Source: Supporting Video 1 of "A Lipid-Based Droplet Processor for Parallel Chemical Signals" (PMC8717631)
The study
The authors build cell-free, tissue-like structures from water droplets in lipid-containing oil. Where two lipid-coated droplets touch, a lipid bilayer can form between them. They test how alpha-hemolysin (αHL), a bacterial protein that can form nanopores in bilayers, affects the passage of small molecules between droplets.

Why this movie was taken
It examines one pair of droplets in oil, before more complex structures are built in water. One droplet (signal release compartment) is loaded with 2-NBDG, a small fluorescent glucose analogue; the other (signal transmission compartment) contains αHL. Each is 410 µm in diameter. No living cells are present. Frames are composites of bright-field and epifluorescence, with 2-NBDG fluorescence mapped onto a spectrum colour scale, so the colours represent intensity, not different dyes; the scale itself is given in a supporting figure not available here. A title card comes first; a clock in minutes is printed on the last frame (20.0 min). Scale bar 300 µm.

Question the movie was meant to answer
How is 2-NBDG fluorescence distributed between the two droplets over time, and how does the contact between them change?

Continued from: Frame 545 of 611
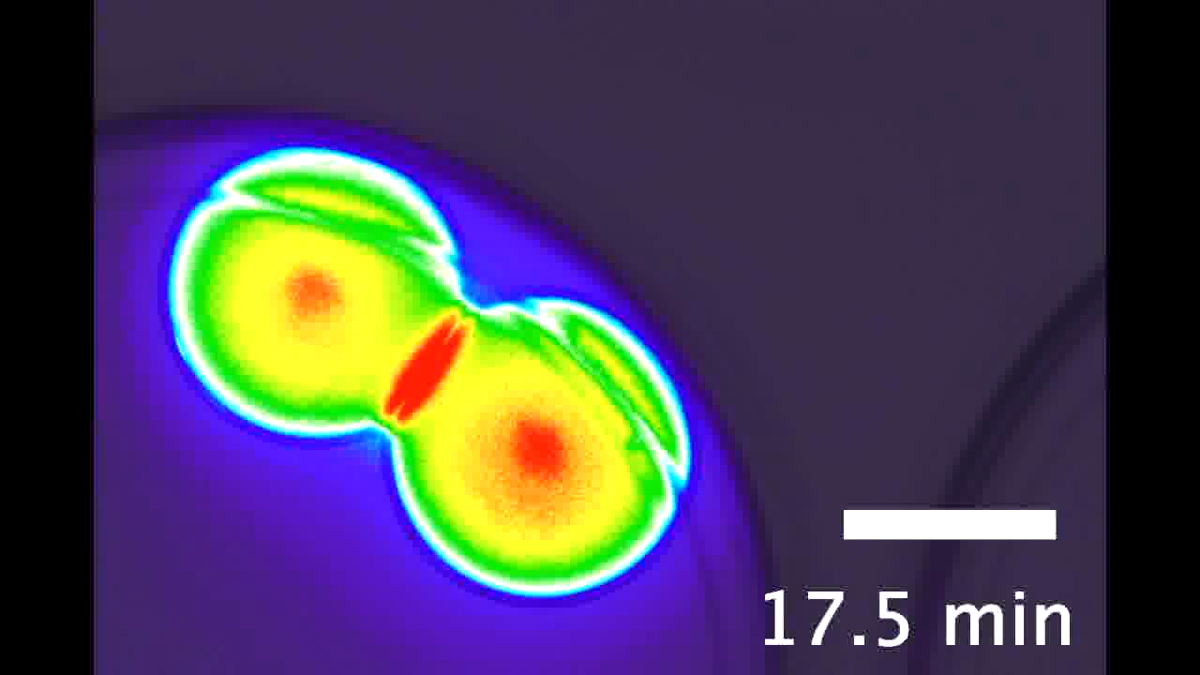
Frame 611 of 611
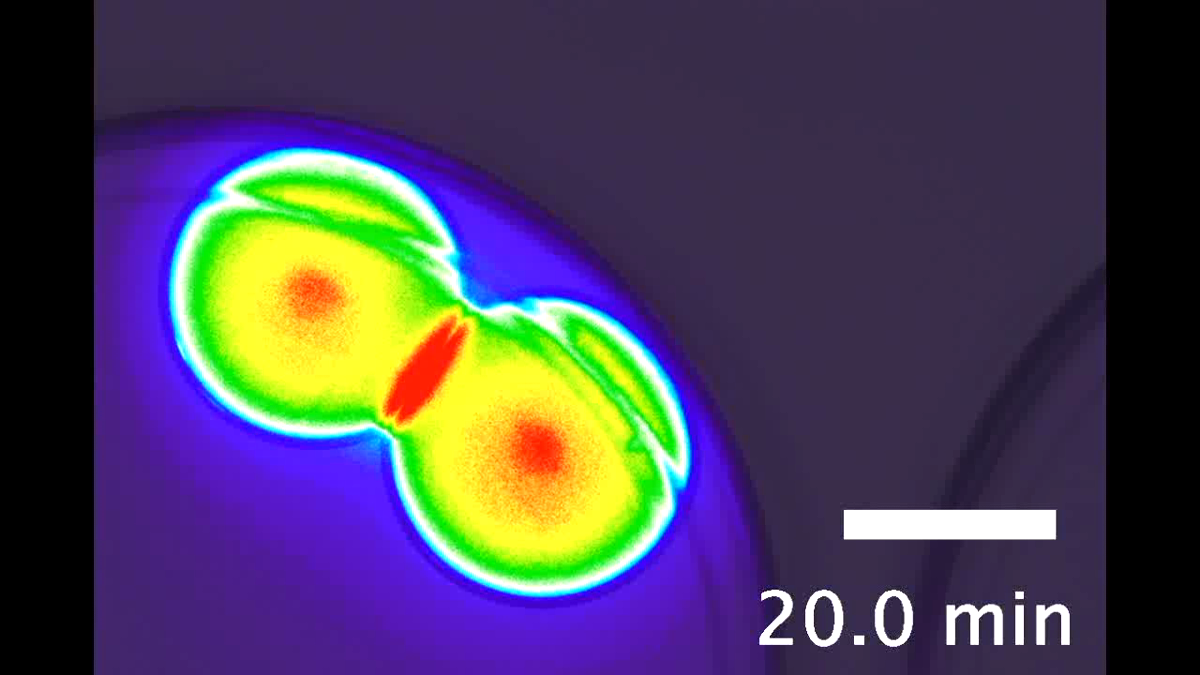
The two droplets are now close to balance, and net 2-NBDG transfer has become too small to follow with confidence. From 17.5 to 20.0 min the αHL droplet's bright centre broadens only faintly and the release droplet's intense zone hardly changes. Part of this apparent change is compression clearing. Dye can keep crossing in both directions through open αHL pores while the net flow fades, so this plateau need not mean that pores have closed.

The release droplet stays slightly brighter at its core, but the outer bands of the two droplets are now about equal, so uneven illumination, suggested earlier when the field shifted, could account for some of the remaining difference.

The outlines stay separate, so near-balance was reached without visible fusion. Across the movie, 2-NBDG went from one droplet to both as the pair changed from barely touching spheres to a joined pair whose centres are about 40 µm closer, with most of that approach in the first six minutes and a slow creep since. Transfer alongside a developing contact is consistent with αHL pores in a growing bilayer. An αHL-free pair would be needed to exclude leakage.

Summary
Two lipid-coated water droplets model communicating cells. Where their monolayers meet they can form a bilayer, which αHL from the transmission droplet may perforate, letting 2-NBDG diffuse down its gradient. At 0.0 min the dye was almost entirely in the release droplet, and the droplets barely touched. A faint glow had probably begun to enter the αHL droplet's facing side by 0.5 min; it was clear by 1.0–1.5 min and reached the far side by about 2.5 min. By 3.5 min a plume stood at the contact. Meanwhile the dark seam between the droplets, about 20 µm wide at first, closed by about 5.0–5.5 min as the pair turned and pulled together. The αHL droplet then brightened while the release droplet faded, first on its contact side. From about 10 min the difference between them halved roughly every three minutes while their summed signal stayed nearly constant, and by 20.0 min they were almost balanced. The contact kept lengthening slowly throughout. Separate outlines and gradual filling argue against fusion.

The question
The movie answers most of it. Fluorescence goes from one droplet (frame 101, 0.0 min) to entry at the contact (frame 193, 3.5 min), a clear but shrinking difference (frames 353 and 377), and near-equal signal (frame 611, 20.0 min). The contact changes from tangent spheres to a joined waist by about 5.5 min, with the centres moving from about 430 to 405 µm apart, then creeps on to about 390 µm by 20 min. Dye entry and contact growth overlap in time, so bilayer growth probably aided the early influx. Absolute concentrations cannot be read from the uncalibrated scale, and the pair has no αHL-free partner. In other droplet pairs, riboflavin, which is similar in mass, was detected in the acceptor with αHL but not without it [PMC7736871], and a dye showed no measurable passage through oil when droplets did not touch [PMC5041184]. Pores are therefore the likelier route, but this movie does not prove it.

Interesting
1. Dye entry is faint at 0.5 min and quickens over about the first two minutes, while the seam between the droplets narrows. This could reflect bilayer growth, αHL assembly or both. I am confident of the overlap but not of the cause. Varying αHL dose while recording capacitance (bilayer area) and conductance (open pores) would separate them, with an αHL-free pair testing leakage.

2. The late halving time, about three minutes, is close to the two to two and a half minutes estimated for an open hole as wide as the contact, if 2-NBDG diffuses like a sugar of its size. The membrane may thus add only modest resistance, which would need many pores; moderately unsure, because the scale and bilayer area are uncalibrated. Calibrated dye with measured conductance would give permeability per pore.

3. The strip at the contact brightened even as the release droplet dimmed, ending as two matching lobes either side of a fine line. The symmetry makes light bent at the facing edges of both droplets likeliest; dye or lipid-bound material collecting there is possible but doubtful. Confocal sections, with a labelled lipid and a membrane-impermeant dye, could distinguish these.

